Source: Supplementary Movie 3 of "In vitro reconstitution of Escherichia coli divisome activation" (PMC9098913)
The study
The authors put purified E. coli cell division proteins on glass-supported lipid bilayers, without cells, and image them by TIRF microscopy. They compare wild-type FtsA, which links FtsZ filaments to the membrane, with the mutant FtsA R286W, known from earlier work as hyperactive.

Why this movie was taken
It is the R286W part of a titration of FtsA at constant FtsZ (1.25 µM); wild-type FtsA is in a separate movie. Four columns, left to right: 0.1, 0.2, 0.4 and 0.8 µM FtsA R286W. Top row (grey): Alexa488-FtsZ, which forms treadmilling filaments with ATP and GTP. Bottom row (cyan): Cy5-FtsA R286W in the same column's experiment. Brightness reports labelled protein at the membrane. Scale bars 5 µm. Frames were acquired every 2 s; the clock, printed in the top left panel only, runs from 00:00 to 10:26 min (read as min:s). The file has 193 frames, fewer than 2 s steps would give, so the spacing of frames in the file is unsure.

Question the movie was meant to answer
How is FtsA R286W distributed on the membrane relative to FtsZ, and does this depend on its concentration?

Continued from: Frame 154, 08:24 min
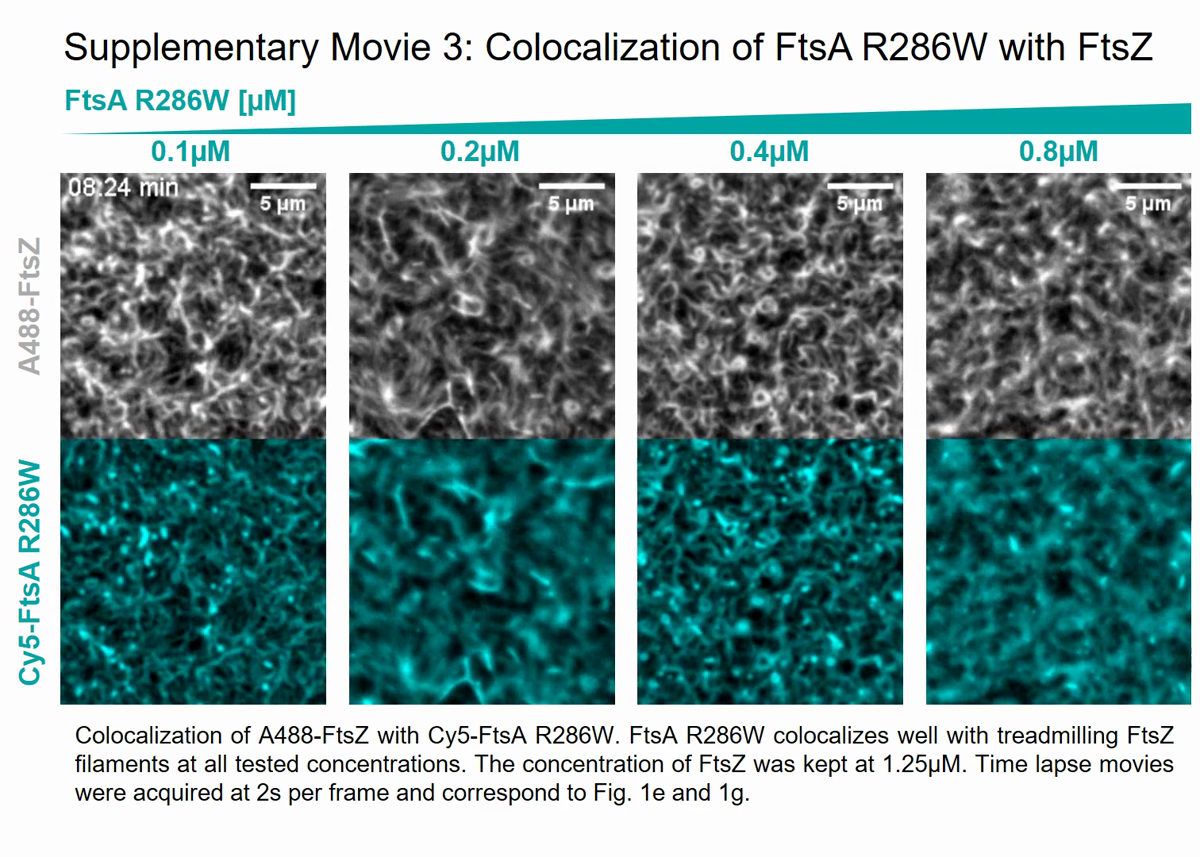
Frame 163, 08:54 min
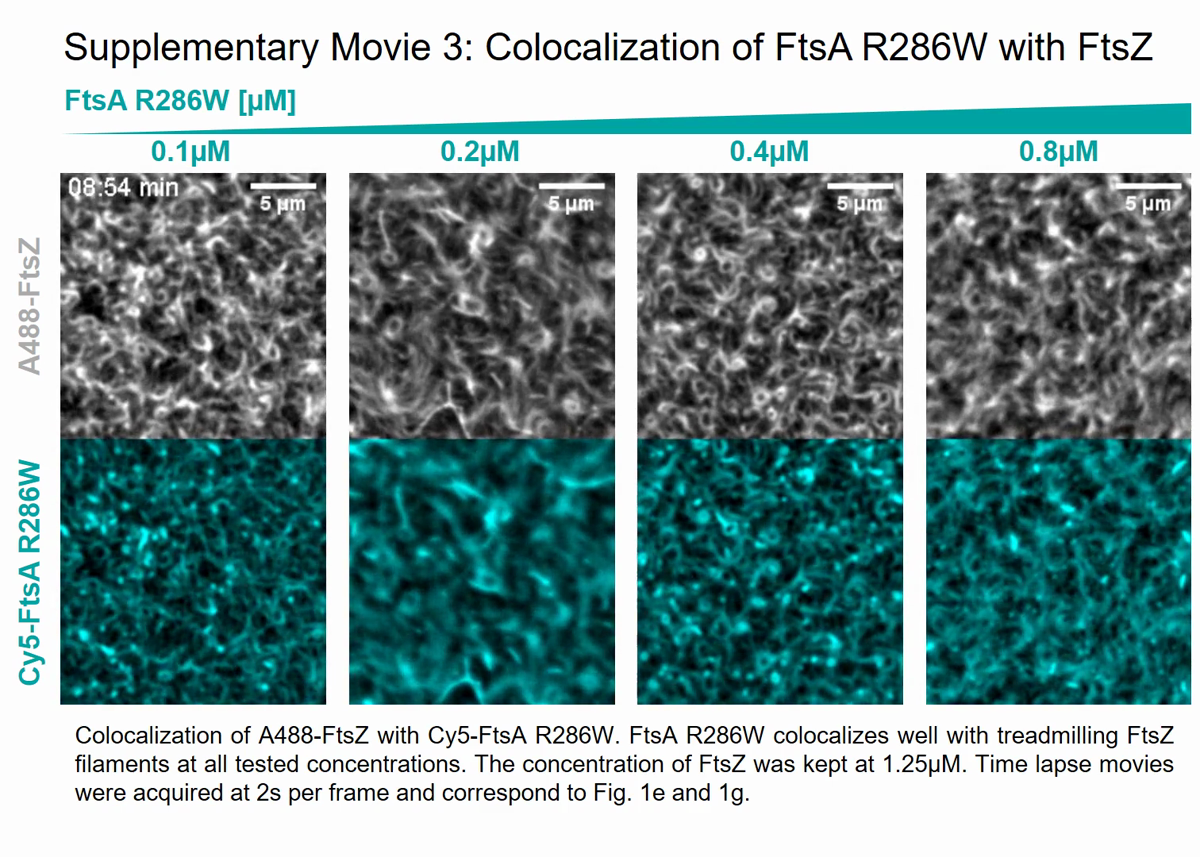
FtsZ at 0.1 µM anchor breaks its branching strands back into a finer mesh of short curls, so the joined-up network at 08:24 was temporary. As filaments begin to refill the gap those strands bordered, a new one opens near the opposite edge from about 08:40; by 08:54 FtsZ there is at about a fifth of the average and FtsA at a third. Local disassembly balanced by assembly elsewhere would explain this. FtsA R286W keeps its bright row of puncta near the new gap, including the rod, with FtsZ gathered on it, which supports longer-lived anchoring sites within a changing mesh.

At 0.2 µM the bar endures in both proteins. It ends, as it has from the start, in a small loop that is distinct in FtsZ and faint in FtsA, probably curved filaments growing off the bundle's end. A small ring low in the field and the main ring, now more angular, also remain.

At 0.8 µM FtsA sharpens within seconds of 08:24 into threads and curls as focus returns, confirming that the mutant decorates filaments at high supply. At 0.4 µM the network stays ring-rich, and one compact cluster brightens in both proteins.

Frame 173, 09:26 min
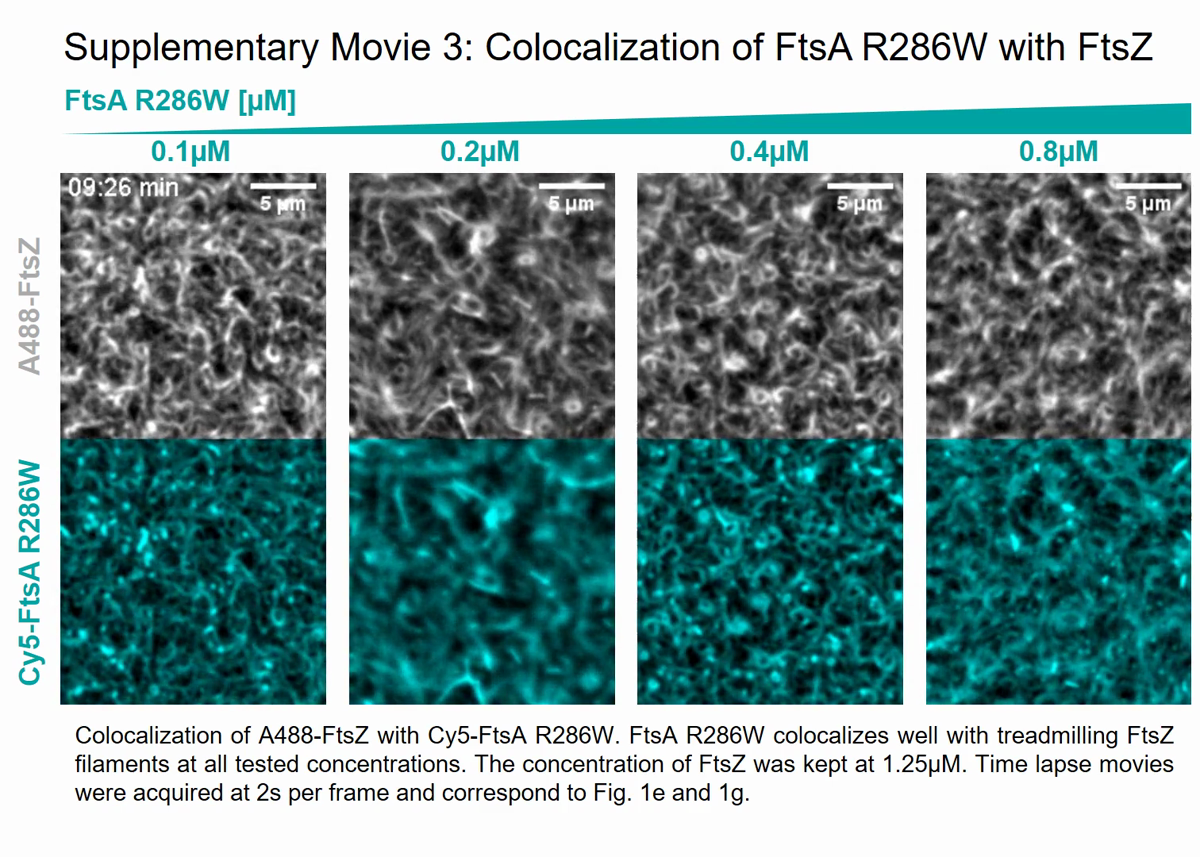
FtsZ at 0.1 µM anchor closes the gap that was dark at 08:54, rebuilding filaments across it by about 09:10, so that opening lasted well under a minute, and FtsA R286W comes back with it. Elsewhere FtsZ trades short, bright curls for longer curved strands bordering small new gaps, and one compact hook stays recognisable from about 09:10. The network thus swings back toward the joined-up form of 08:24, probably through repeated bundling and turnover. The FtsA row of puncta barely changes and keeps FtsZ gathered on it, further support for lasting anchoring sites.

At 0.2 µM FtsZ loses a small ring beside the swirl within about 15 s, while the bar and fork endure in both proteins and the ring low in the field persists. Small rings there can therefore be short-lived or lasting.

At 0.8 µM FtsZ opens several dark pockets above denser streaks, falling to about 36% of the average there, and FtsA falls to about 41%, so the mutant is cleared almost as completely as FtsZ even at high supply. At 0.4 µM FtsZ softens, probably with focus, but keeps its low ring and a bright compact cluster, both with FtsA on them.

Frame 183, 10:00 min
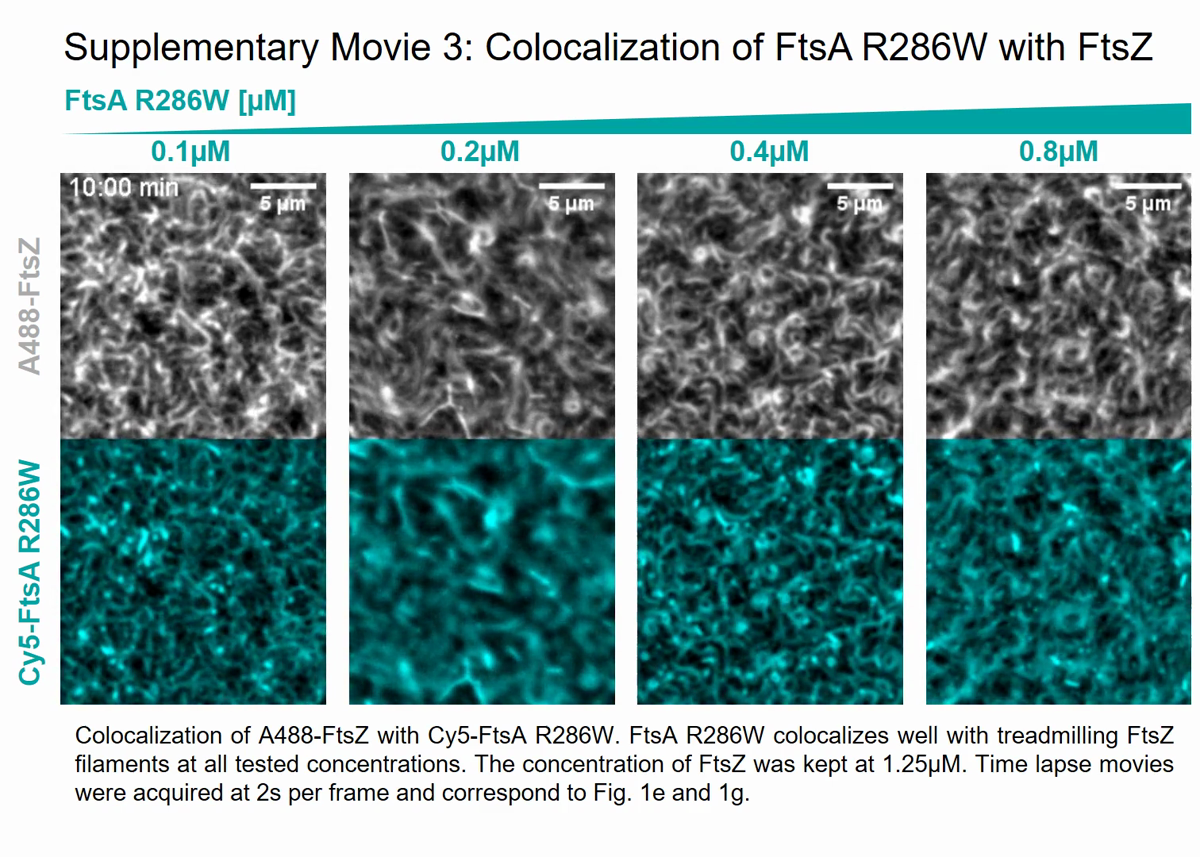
FtsZ at 0.8 µM anchor partly refills the dark pockets open at 09:26, and FtsA R286W returns in step. FtsZ there climbs from about 36% to 57% of the average and FtsA from 41% to 58%; the two deepest pockets are still sparse at 10:00. FtsZ also draws a rounded loop close to where the earlier long-lived ring stood, and FtsA outlines it. Loss followed by refilling in both proteins fits an anchor that rebinds wherever filaments reassemble, although sliding is still not excluded.

At 0.1 µM, FtsZ loses its compact hook and many of its longer strands by 09:44, so that joined-up form was again temporary. A gap deepens in both proteins below the row of FtsA puncta as FtsZ collects around the row, whose puncta change little.

At 0.2 µM the bar and fork endure in both proteins, and FtsZ lays longer diagonal strands, with FtsA along them. At 0.4 µM a bright compact cluster dims in both proteins and FtsZ shows more wavy strands, which FtsA follows, but the low ring persists beside a brightening neighbour. Even this ring-rich network is remodelled around structures that last.

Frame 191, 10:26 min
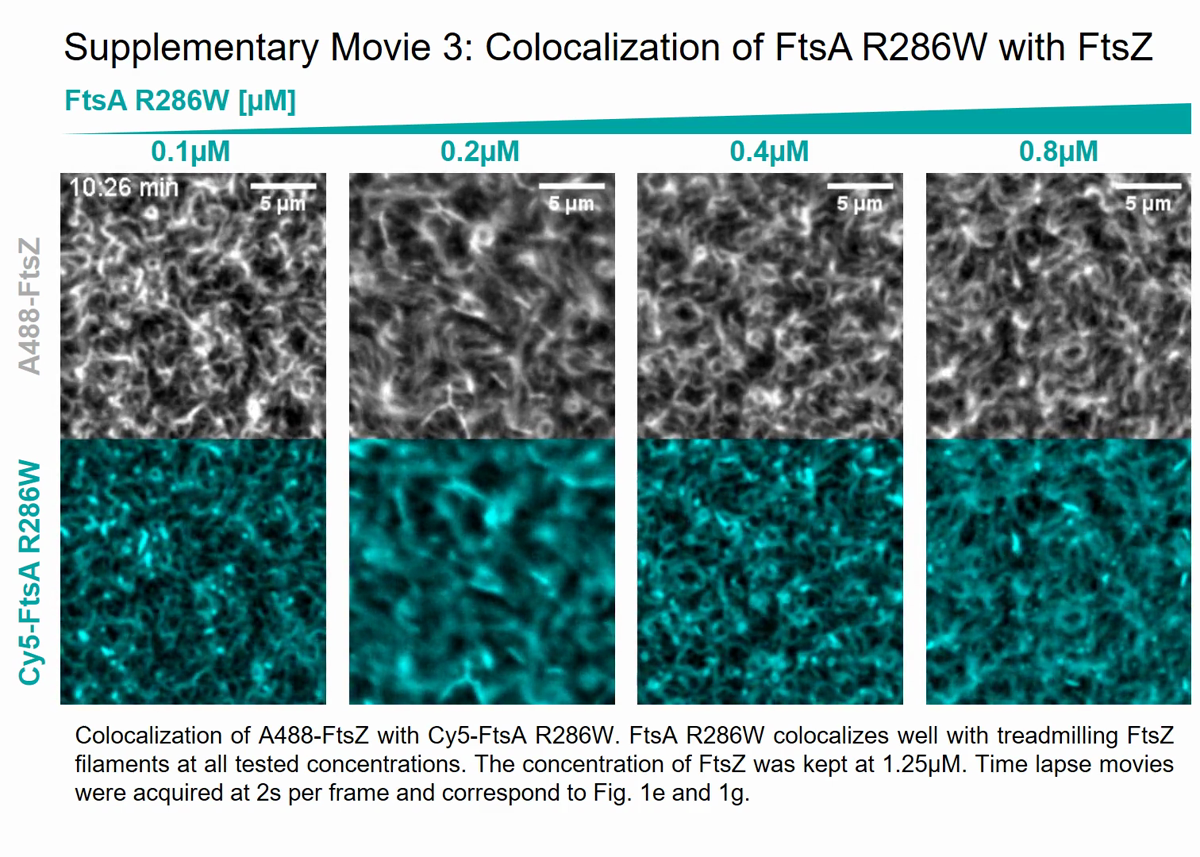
FtsZ is still rebuilding its network at the end, with no sign that filaments are running down. At 0.1 µM anchor it closes two submicrometre rings near the row of puncta by about 10:16. One curls up from a hook seen at 10:00, and FtsA R286W lies along the hook and then the ring as it closes, with no visible delay. The second carries a fainter FtsA ring. Even scarce anchor thus joins newly curved filaments within seconds. Nearby, an FtsZ cluster brightens and then shrinks, while the paired puncta persist.

At 0.2 µM the bar and fork endure in both proteins; the main ring has become an angular loop pressed against its rod. At 0.4 µM FtsZ trades some wavy strands for curls and rings. At 0.8 µM it keeps its rounded loop, outlined by FtsA too, and both proteins thin out in a pocket nearby.

Across the titration the mutant stays on FtsZ filaments instead of spreading evenly, and as closely at 0.8 µM as at 0.1 µM. Exchange of single anchors remains inferred, since this movie does not follow single molecules.

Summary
FtsZ polymerises with GTP, and FtsA tethers its filaments to the bilayer. The network is assembled at 00:00 and is remodelled, without obvious rundown, until 10:26. Arcs, swirls and many rings dissolve and re-form within tens of seconds to minutes. Density also travels around rings at a median of about 20 nm per second at 0.2 to 0.8 µM, mostly in one sense within a column, and less consistently at 0.1 µM. This is as expected for treadmilling, although individual ends are not followed. FtsA circulates with FtsZ.

FtsA R286W shares essentially all of these changes. At 0.8 µM both proteins thin along a strip until about 05:00 and return gradually, completely only by about 08:24; pockets open at 09:26 are partly refilled by 10:00. This fits an anchor that repeatedly detaches and rebinds, though sliding of filaments with attached FtsA is not excluded.

Turnover is uneven. At 0.2 µM a fork persists in both proteins throughout and a ring that closes by 02:28 lasts to the end, flattened. A 0.8 µM ring lasts from about 00:40 to 07:00. A 0.4 µM ring low in the field, clear by 02:40, is still there at the end. Bright FtsA puncta with FtsZ on them last for minutes at 0.1, 0.2 and 0.4 µM.

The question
FtsA R286W lies on FtsZ filaments at all four concentrations, and the closeness of the match does not fall with concentration. After correcting a fixed displacement between the channels, the two patterns correlate at about 0.87, 0.95, 0.87 and 0.92 from 0.1 to 0.8 µM, steadily through the movie. Where FtsZ is sparsest, displayed FtsA is about a fifth of its level where FtsZ is densest, in every column. In the companion wild-type movie the same measures give correlations of about 0.76, 0.73, 0.28 and 0.24, and at 0.8 µM wild-type FtsA is almost as bright between filaments as on them. The mutant therefore resists the even spreading seen with wild type.

What does change with concentration is the network. It is a fine, fast-changing mesh with conspicuous puncta at 0.1 µM and longer bundles and rings above. Brightness scaling and background are unknown, so absolute amounts, a dim diffuse pool and exchange rates remain unmeasured, and each condition is one field.

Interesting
First, network persistence peaks at 0.2 µM. The FtsZ pattern correlates with itself 33 s later at about 0.46, 0.84, 0.67 and 0.65 from 0.1 to 0.8 µM. In other work R286W promotes FtsZ bundling (PMC5832921), and thick bundles might change shape slowly, but a membrane defect could also pin structures such as the fork. The difference is measured, its cause unknown. Repeats with labelled lipid, and photobleaching of both proteins, would test it.

Second, some FtsA puncta outlast the surrounding mesh by minutes; at 0.1 to 0.4 µM, 83 to 100% of bright ones are still bright after two and a half minutes, against 50 to 75% at 0.8 µM. Small FtsA assemblies could act as lasting anchoring sites. I am sure of the persistence, less of the role. Single-molecule dwell times, and washing out FtsZ, would show whether FtsA stays there independently.

Third, at 0.1 µM both proteins brighten by roughly a fifth over ten minutes as FtsZ shifts, with reversals, from short clustered filaments toward longer strands and loops. Anchor might accumulate slowly and favour longer filaments. This is tentative because focus and display scaling may contribute. Autofocused repeats with calibrated FtsA density would test it.

